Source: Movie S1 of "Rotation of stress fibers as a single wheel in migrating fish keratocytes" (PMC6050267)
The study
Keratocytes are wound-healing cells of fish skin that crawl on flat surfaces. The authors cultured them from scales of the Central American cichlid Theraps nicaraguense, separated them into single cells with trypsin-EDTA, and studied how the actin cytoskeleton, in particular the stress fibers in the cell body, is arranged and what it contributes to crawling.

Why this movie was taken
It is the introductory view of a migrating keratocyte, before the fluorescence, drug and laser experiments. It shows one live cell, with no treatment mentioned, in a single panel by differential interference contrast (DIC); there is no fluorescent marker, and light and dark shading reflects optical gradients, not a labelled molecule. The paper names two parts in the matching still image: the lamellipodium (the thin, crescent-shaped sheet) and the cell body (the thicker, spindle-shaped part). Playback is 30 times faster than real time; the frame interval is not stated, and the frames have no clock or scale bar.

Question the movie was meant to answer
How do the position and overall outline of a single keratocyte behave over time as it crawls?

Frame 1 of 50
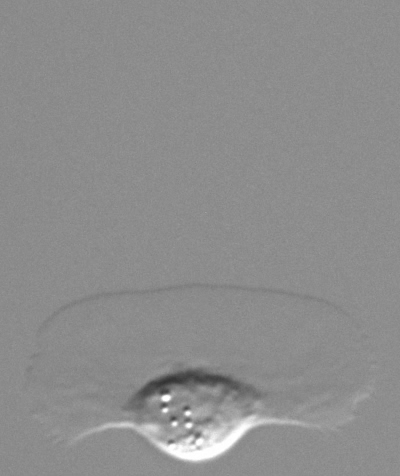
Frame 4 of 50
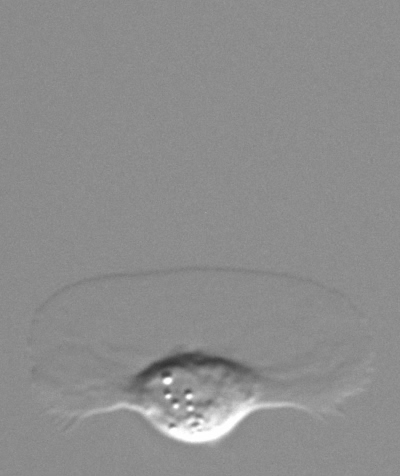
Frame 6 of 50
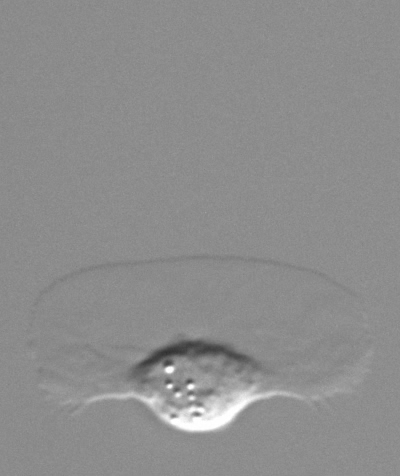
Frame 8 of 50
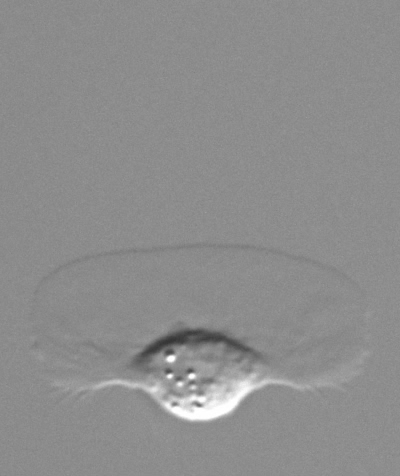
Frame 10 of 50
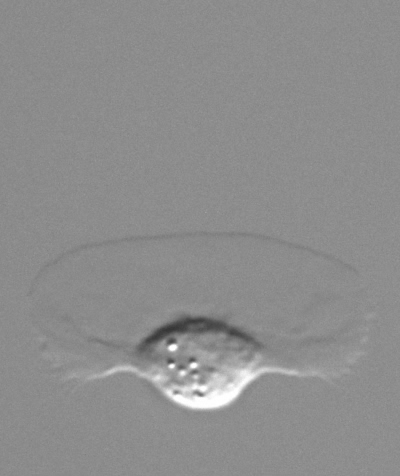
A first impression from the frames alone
Granules turn far too little for the cell body to be rolling as one no-slip wheel. The frames show the body advancing roughly 2.9 times its own front-to-rear depth. If the body were a round wheel rolling without slip, that distance would mean close to one full turn (inference from geometry). Instead, the five clearest granules only slide rearward by about a fifth to a quarter of the body's depth. They keep a recognisable pattern, and none completes an orbit or makes a sustained forward return. Other keratocyte work reports rolling of the body or its fibers. If that also happens here, these granules may sit in an inner core or pocket that is poorly coupled to a rotating shell of fibers, or the wheel slips strongly, or it turns intermittently. The movie cannot choose between these because DIC gives no height and the body may not be round in section.

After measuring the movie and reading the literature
Cell granules barely roll as a keratocyte crawls
In one crawling fish skin cell, four bright granules drifted only slightly backwards while the cell travelled nearly three times its body depth, far too little for a steadily rolling wheel without slip; slow, slipping rolling was already reported for such cells, so this is probably ordinary.

Keratocyte bodies are thought to roll as they crawl. The first reader noticed granules that hardly turn. In the one cell available this holds for all four granules that could be followed to the end. The body travels 2.88 of its own depths while the granules shift rearward by 13-22% of one depth. Speed is steady and no frames repeat.

Three things needed to find the cause are missing: the frame interval, the height of the granules, and a marker of the fibre shell in the same cell. What follows about cause is inference.

If the granules turn together at a constant rate about an axis near the body's centre, the best turn is about a quarter of the no-slip amount, and half or full rolling fits clearly worse. Leaving out the least secure granule changes nothing, and simulated rolling was recovered. With the axis free, almost no rotation fits slightly better. So the result is an upper limit near a third. Time-varying rolling was not fitted.

The slide is also uneven. All four granules move back at one rate in the first half; then two stop and two continue slowly, while the cell keeps going. Constant rolling does not explain this.

The likeliest meaning is ordinary. The source paper already puts rolling at about half of travel and shows ventral fibres lagging less, relative to speed, in fast cells. The body is flat-bottomed, so a circular wheel is a poor model, and interior points move less than the rim. Some of my own measurements count against this. My slide of 0.24 in the fast cell resembles the granule estimate, but the paper's plotted point for it implies about 0.4. One fibre in Movie S3 rolls almost without slip, though in a different cell.

The main rival is an interior that turns more slowly than its fibre shell. The nearest paper I opened, a 2025 review from the same group, says that fibres turn fastest when recorded with nucleus or membrane, so this too has a published relative. It also describes earlier particle tracking that I could not open. What remains undescribed in the papers I opened is the halting of two of four granules in a steadily crawling cell. Granules that enter the bright rear rim cannot be followed, so a hidden upward turn there is possible.

The deciding test is three-dimensional imaging of fibres and granules in the same cells over a range of speeds. Equal slow turning would mean slip; a faster shell would mean an uncoupled interior.

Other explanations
1. Interior turning more slowly than the fibre shell (first reader's core). About 25%. For: a review says fibres turned fastest when recorded with nucleus or with membrane; the S3 fibre, in a different cell, rolls faster than these granules could. Against or untested: no shell marker in S1. May coexist with slip.

2. Intermittent rolling. About 12%. For: two of four granules stop near frame 26. Against: the other two keep sliding, and body speed is steady. Time-varying rotation was not fitted, so it stays open.

3. Local flow or packing unrelated to rotation. About 7%. For: all four shift at the same rate at first, like a translation, and near-zero rotation with a remote axis fits slightly better than a central wheel. Against: granules at similar depth below an axis would look the same.

4. Tracking or display artefact. About 1%. Against: jitter 0.4 px, smooth tracks, motion visible by eye.

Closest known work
PMC12582641 (2025 review, opened) is nearest: it reports that Anderson 1996 saw particles near the substrate move backward and those near the top move forward, that nucleus and membrane also rotate, that fibres turned fastest, and that predicted rolling is half of measured speed. Left as new: granules in one cell sliding so little, and two of four stopping.

PMC6050267 (source, opened): same preparation; half-speed rolling and slip in fast cells. Differs: measured on fibres, not granules.

PMC10449835 (passages only): quantum dots diffuse slowly in the keratocyte cell body; no rotation in the passages read.

PMC2120980 (Anderson 1996; tried, unavailable), Svitkina 1997 and Okimura 2025 (Cell Rep Phys Sci) were not opened; they are known only through the papers above. Any of them may already show weakly moving granules.

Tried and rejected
The first automatic S3 track jumped between fibres and gave f=-0.26; it was discarded. The repeat used a seed and a predicted step, so it is guided; it gave 1.64 and 1.46 rad in the left and centre sections of one fibre, f=0.92 and 1.12 with half-depth as radius, about 0.8 with half-height.

Texture-shear estimates in the centre and right of the S1 body gave about zero slide, but fixed DIC shading can produce that, so they do not show that the nucleus is still.

Constant DIC contrast of G1 (25-28) hints at little height change, but the DIC objective and depth of focus are not stated, so it is not relied on. Sideways motion was not used because the body-centre fit drifts at the last frames.

